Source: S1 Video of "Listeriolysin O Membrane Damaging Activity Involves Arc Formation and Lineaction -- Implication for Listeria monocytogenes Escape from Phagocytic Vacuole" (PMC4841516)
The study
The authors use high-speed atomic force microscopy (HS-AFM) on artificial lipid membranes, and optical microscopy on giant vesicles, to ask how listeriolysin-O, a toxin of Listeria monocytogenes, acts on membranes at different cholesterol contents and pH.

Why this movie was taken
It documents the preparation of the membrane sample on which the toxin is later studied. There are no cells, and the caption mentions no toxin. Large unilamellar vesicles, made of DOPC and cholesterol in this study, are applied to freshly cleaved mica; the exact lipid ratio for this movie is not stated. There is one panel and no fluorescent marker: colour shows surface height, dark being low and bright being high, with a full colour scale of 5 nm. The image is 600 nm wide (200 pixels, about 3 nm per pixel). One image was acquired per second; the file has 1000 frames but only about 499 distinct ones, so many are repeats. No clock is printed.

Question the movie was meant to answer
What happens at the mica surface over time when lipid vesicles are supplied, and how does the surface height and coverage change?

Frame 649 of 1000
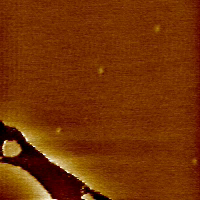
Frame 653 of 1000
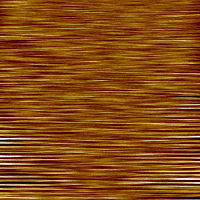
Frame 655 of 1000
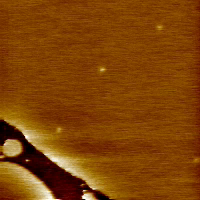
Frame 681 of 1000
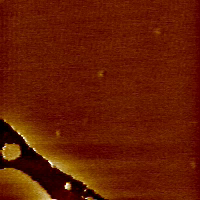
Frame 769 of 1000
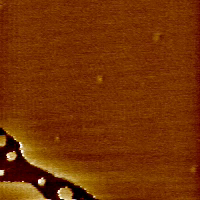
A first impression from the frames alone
A membrane bump hops between sites and returns to one it had left. Frames: the central and lower-left bumps keep a nearly constant separation from about frame 115, so drift and scan distortion can be subtracted. Relative to the central bump, this bump steps by about 15-18 nm between frames 599 and 628, holds its position through 769, is displaced about 25 nm at 799-827 and nearly 40 nm at 856, then is back within about 5 nm of its former site by 895 and stays there to the end. Earlier positions (frames 343-428) also suggest steps, but identity is less certain near the border. Inference: discrete dwell sites and a return suggest reversible trapping, for example a lipid particle under or on the bilayer caught by mica features, rather than free diffusion or a fixed mica defect. Probe pushing is an alternative.

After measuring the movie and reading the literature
A membrane bump hops and returns
In one movie of an artificial membrane, one clear bump made six jumps of 13-29 nanometres and twice returned to a spot it had left, while five neighbouring bumps stayed put; what it is, and whether the microscope tip moved it, was not tested.

What cannot be tested comes first: there is one force and one scan angle, so heat and probe cannot be separated as the driver, and nothing in the recording identifies the bump or its resting places.

When lipid vesicles fuse on mica they form a flat bilayer patch. This patch carries small round bumps. Five of seven that I tracked keep their relative places while the patch edge advances, as if anchored to the support (inference). Two do not.

The clear case lies to the upper right. It was found in 284 of 287 images from frame 427. It made six sudden moves of 13-29 nm. It left its main site at 757, stayed five images 13 nm away, and came back with no measurable error. It left again at 795, stayed 39 images about 28 nm away, and returned between 873 and 877 to within 3.3 nm, of which about 1.5 nm is seen in a fixed bump. A stage move of tens of pixels did not alter its relative position, which excludes distortion. The first reader's core claim holds, with corrections: the first step was two hops, one excursion and return was missed, and the 'nearly 40 nm' value was a single image. A dimmer bump near the right edge also moved and returned, on weaker ground.

Several measurements are less tidy. Two sites rest on four or five images, one site is broad, and the bump was dimmer at its first site. Single-image steps of 4-5 px also occur in fixed bumps.

One object moving between preferred places is the best reading. Whether the probe triggers it is open. Moves go both ways, which speaks against simple dragging, but they favour the fast scan axis. The move at 795 coincides with a change in the apparent shape of all bumps, although over all events that link is at chance (p=0.34). Dim bumps 90-390 nm away switch near the moves more often than a time shift predicts (5 of 7, p=0.016; 3 of 7, p=0.053 with a tighter window), a test chosen after looking.

In another movie three of three similar bumps stayed still for 150 images, and a further movie was inconclusive. The paper passages I retrieved do not mention the bumps. Transient confinement of particles in supported bilayers is known, but two opened papers found or stated that flat mica does not trap, which counts against the mica-trap idea. The movement is real, small and unexplained, chiefly a caution for reading bumps on supported bilayers.

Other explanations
1. Probe-triggered moves, about 0.5, not excluded. For: A's moves favour the fast scan axis (sum |dx| 113, |dy| 55 nm; 6 moves; B: 52 against 63). All fixed bumps change apparent shape together at about 795-801, at one of the hops, and less clearly near 427. Dim bumps switch near A's hops: 5 of 7 other events within 8 file frames, 1.3 expected, p=0.016; within 4 frames 3 of 7, p=0.053. This test was chosen after looking, so it is exploratory. Against: shape change over all tested events is not above chance (p=0.34); moves reverse.
2. Two objects replacing each other, about 0.07. For: bumps can blink (right bump off 389, on 407, off 427), and image 791 has a half-strength companion 10 px left of A. Against: constant strength at s3 and s4, no empty images at the hops, companion on the opposite side from the next move.
3. Drift or scan distortion, below 0.03 for A (fixed neighbours, stage move). For B it is less well excluded, because B lies near the right edge; D at that edge stayed put at other times.
4. Protein or toxin contaminant: cannot be excluded; the caption mentions none.

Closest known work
Nearest opened: PMC4997016 (opened by keyword), iSCAT tracking on mica-supported bilayers; it states that earlier nanoparticle work on supported bilayers saw nano-confinement from multivalent binding, lipid clustering and substrate effects. Same: trapping and release in supported bilayers. Differs: labelled lipids, microseconds; against the mica-trap idea, it found Brownian motion in homogeneous membranes on mica. 
PMC7368039 (opened by keyword): HS-AFM of carbon nanotube porins moving in mica-supported bilayers. Same method and support; known inclusions, reported as diffusion. 
PMC9712761 (opened by keyword): HS-AFM of AqpZ; says flat mica gives no diffusion obstacles and dwell times near 10 s come from protein contacts; also against mica traps. 
PMC7496922 (abstract only): HS-AFM scanning can disrupt streptavidin-biotin bonds, relevant to the probe rival. 
Left as new: only that an unlabelled, unidentified bump in a bilayer prepared from lipids alone does this for seconds to over a minute.

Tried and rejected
Drift or distortion for A: rejected. Two-object swap: no comparable double occupancy, one half-strength companion at 791. Probe-shape change as the cause of all hops: p=0.34, but coincident at 795. One-way dragging: directions balanced. Brightness or noise change at hops: none consistent. First tracker gave no output, replaced by a check. Not done: force or scan-angle series, trace/retrace comparison, height calibration (not available in the file).

